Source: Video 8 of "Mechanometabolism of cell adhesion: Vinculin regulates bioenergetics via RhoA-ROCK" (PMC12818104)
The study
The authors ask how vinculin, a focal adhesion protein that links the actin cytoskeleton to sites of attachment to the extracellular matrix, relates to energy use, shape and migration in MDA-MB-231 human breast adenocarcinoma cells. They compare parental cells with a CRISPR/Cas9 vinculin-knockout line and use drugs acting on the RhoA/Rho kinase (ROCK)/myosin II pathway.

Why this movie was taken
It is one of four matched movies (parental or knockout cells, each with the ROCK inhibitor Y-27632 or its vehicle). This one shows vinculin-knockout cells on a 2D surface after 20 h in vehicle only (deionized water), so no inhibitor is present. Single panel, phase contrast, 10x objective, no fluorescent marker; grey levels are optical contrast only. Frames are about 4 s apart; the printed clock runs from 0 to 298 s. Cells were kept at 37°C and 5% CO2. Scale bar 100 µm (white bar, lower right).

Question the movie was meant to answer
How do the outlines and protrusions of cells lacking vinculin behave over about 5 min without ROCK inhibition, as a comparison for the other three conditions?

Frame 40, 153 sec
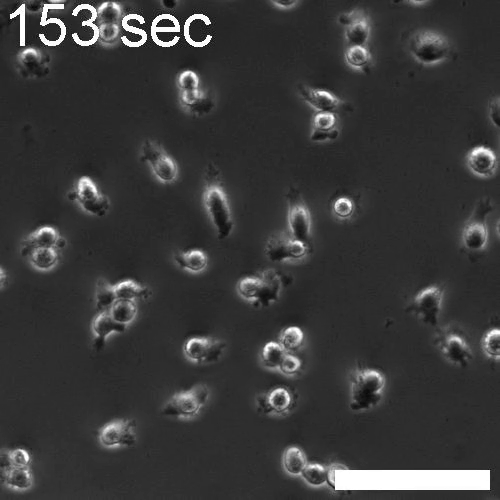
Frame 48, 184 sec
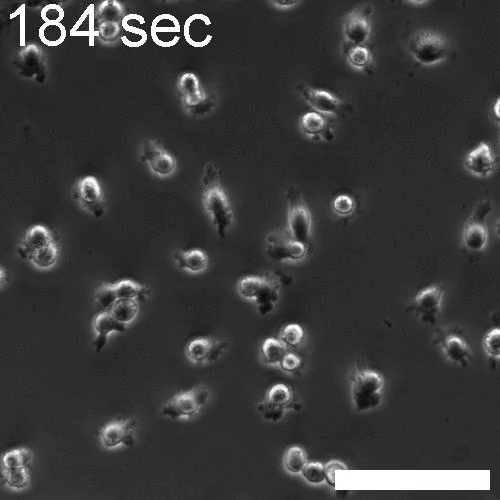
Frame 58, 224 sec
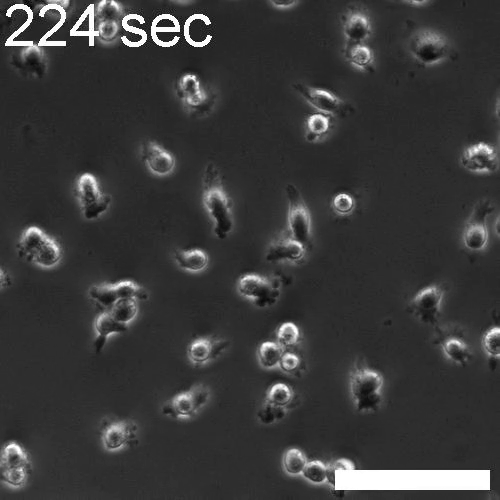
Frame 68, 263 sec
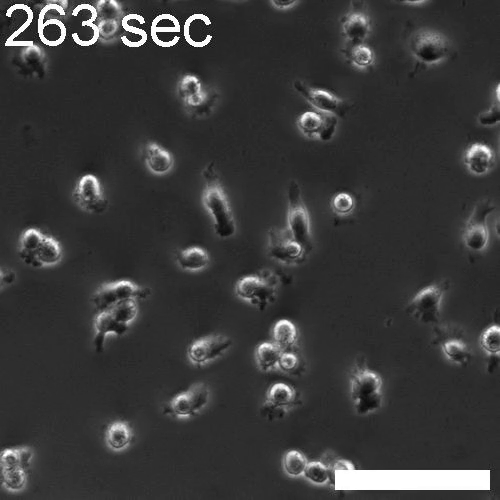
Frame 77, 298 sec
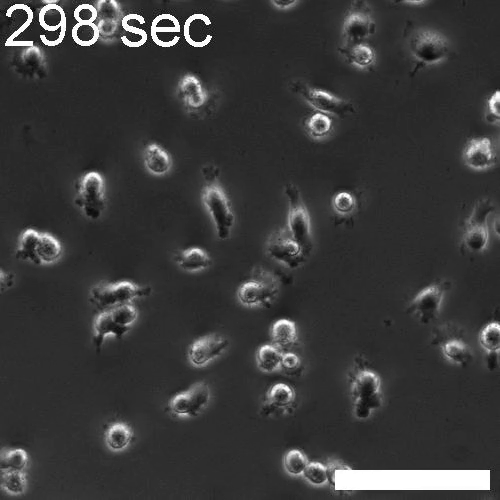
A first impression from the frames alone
Cell body and lobe move in antiphase, and successive cycles look shorter. Seen: the cell is compact near 133, 212, 255 and 290-298 s with lobed phases between, so the intervals fall from about 80 s to about 40 s. The body swings away as the lobe opens and slides back as it shrinks, with almost no net travel. Inference: a mechanical oscillator in which cytoplasm shuttles around a small attachment, with cortex recapture setting the pace. Known: cortical actomyosin oscillations and bleb cycles occur in poorly attached cells. Shortening over so few cycles could be chance.

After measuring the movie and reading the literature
Cell body swings away from its own blebs
In a few loosely attached breast cancer cells without vinculin, the round body shifts away from the side where a bleb swells, but the apparent speeding-up of this cycle is not supported.

Two parts of the finding fail. The cycles do not measurably shorten, and the supposed resting state at 133 s is not one. There lobe area is near 100 px, three times its value at 114-118 s, and the body is far down and right with a faint lobe at its upper left. Lobe maxima fall at 35, 82, 176, 239 and 267 s, the autocorrelation is weak, and noise of equal persistence gives a comparable shortening in 15% of eligible runs. In the clearest neighbour the intervals lengthen, from 78 to 94 s. A test of any period needs a longer recording, which does not exist here.

What remains is the rocking. The round cell's body makes excursions of 5-7 µm in a field that drifts by under half a micrometre. When a lobe opens below, the body goes up; when it opens on the right, the body goes left. Body and lobe vectors correlate at -0.63. Part of this is geometry, since a bright body hides lobes on its own side: a null including that effect averages -0.31, but none of 31 shifts reaches the observed value, and two other trackers agree. An isolated neighbour, A, gives -0.61 with a null of zero. Counted over the field, 3 of 9 knockout cells beat the null and 6 do not; one of the three (H) has a less secure track. The pooled mean is more negative than its null even without target and A, but all cells share one field and the pooled test is approximate. None of three parental cells shows it; they are spread, so shape and adhesion differ along with vinculin.

The likeliest cause is ordinary bleb mechanics: cytoplasm enters a bleb, the body is left opposite, and retraction returns it. The paper demonstrates blebs in knockout cells and their loss under ROCK or myosin inhibition, and smaller focal adhesions. That cytoplasm flow, a pinned contact or cortex recapture drives the swing is inference; phase contrast cannot show it, and a pivot about a contact remains possible.

The figures that show or summarise this experiment (Figs. 2-5, S2, S3) count blebs and plot persistence over hours, but no body swing or bleb timing. The nearest paper opened, PMC9016622, already describes such blebs in this cell line on this time scale. Older work on cortical shape oscillations appeared only as citations and was not read. What is left is a small measured detail of known blebbing.

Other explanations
1) Pivot or rocking about a small contact or a tether to the spindle cell, exposing a lobe by tilt. About 15%. For: body and lobe move within about one frame; the target abuts its neighbour. Against: lobes change size and shape, and A does it without a touching neighbour. Needs contact imaging, which cannot be run.
2) Optical or geometric coupling (body hides lobes; halo shifts). About 10% as the whole cause. For: occlusion nulls -0.31 (target) and -0.27 (C). Against: 5-7 µm moves of the whole ring, and A with null 0.00 under one tracker and 0.01 under another.
3) True oscillator with a set, shortening period. Under 5%. For: A has three lobe maxima at 55, 133, 227 s (autocorrelation 0.34 at 82 s). Against: A's intervals lengthen (78, 94 s); the target is irregular, and noise mimics its shortening in 15%. The needed 30 min recording does not exist.
4) Stage drift: excluded, 0.7 px or less.

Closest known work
Nearest opened: PMC9016622 (passages): blebs of MDA-MB-231 cells, including large ones around the perimeter or smaller ones concentrated on one side; expansion within about 30 s, retraction in about 2 min. Same line and time scale; no body countermotion in the passages read. What is left as new is only the measured body-lobe antiphase in 3 of 9 vinculin-knockout cells.
PMC12818104 (source, opened): same blebbing; no body displacement or timing found.
PMC4632591 (opened, passages): model of bleb expansion and retraction as a pressure cycle; not body swing.
PMC8982894 (opened, passages): travelling cortical contraction waves in mouse embryos, 80-150 s; a true oscillator in other cells.
PMC4328143 (opened, passages): contractility fluctuations leading to stable blebs; here blebs retract.
PMC9337749 (opened, passages): bleb review; nothing on rotating blebs in the passages found.
PMC2705188 (opened, only its references matched): cites Paluch 2005 on cortical shape oscillations and Pletjushkina 2001. Neither was read; they may already contain the body motion, so absence from print is not claimed.
PMC5344302 (search abstract only): vinculin loss and amoeboid-like movement.

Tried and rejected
First batch of neighbour cells used mis-scaled seeds and was discarded, then redone. A bright-centroid tracker shifts with halo brightness, yet gives the same target result. A plain shift null was too lenient, so an occlusion-aware one was added and extended to D, 'static' and three parental cells (a check returned no output). Y-27632 round cells: rms 1.6 and 2.9 px, tracks slip, not a clean negative. Parental cells: 1.1-1.5 px rms against 4.7 (target) and 2.7 (A), but n = 3 and different in shape, so vinculin is not isolated; several knockout cells also move little (E 1.3, F 1.0, static 1.5 px). Circus-like travel of the bleb site: one sweep left-bottom-right at 141-200 s, not cleanly repeated.

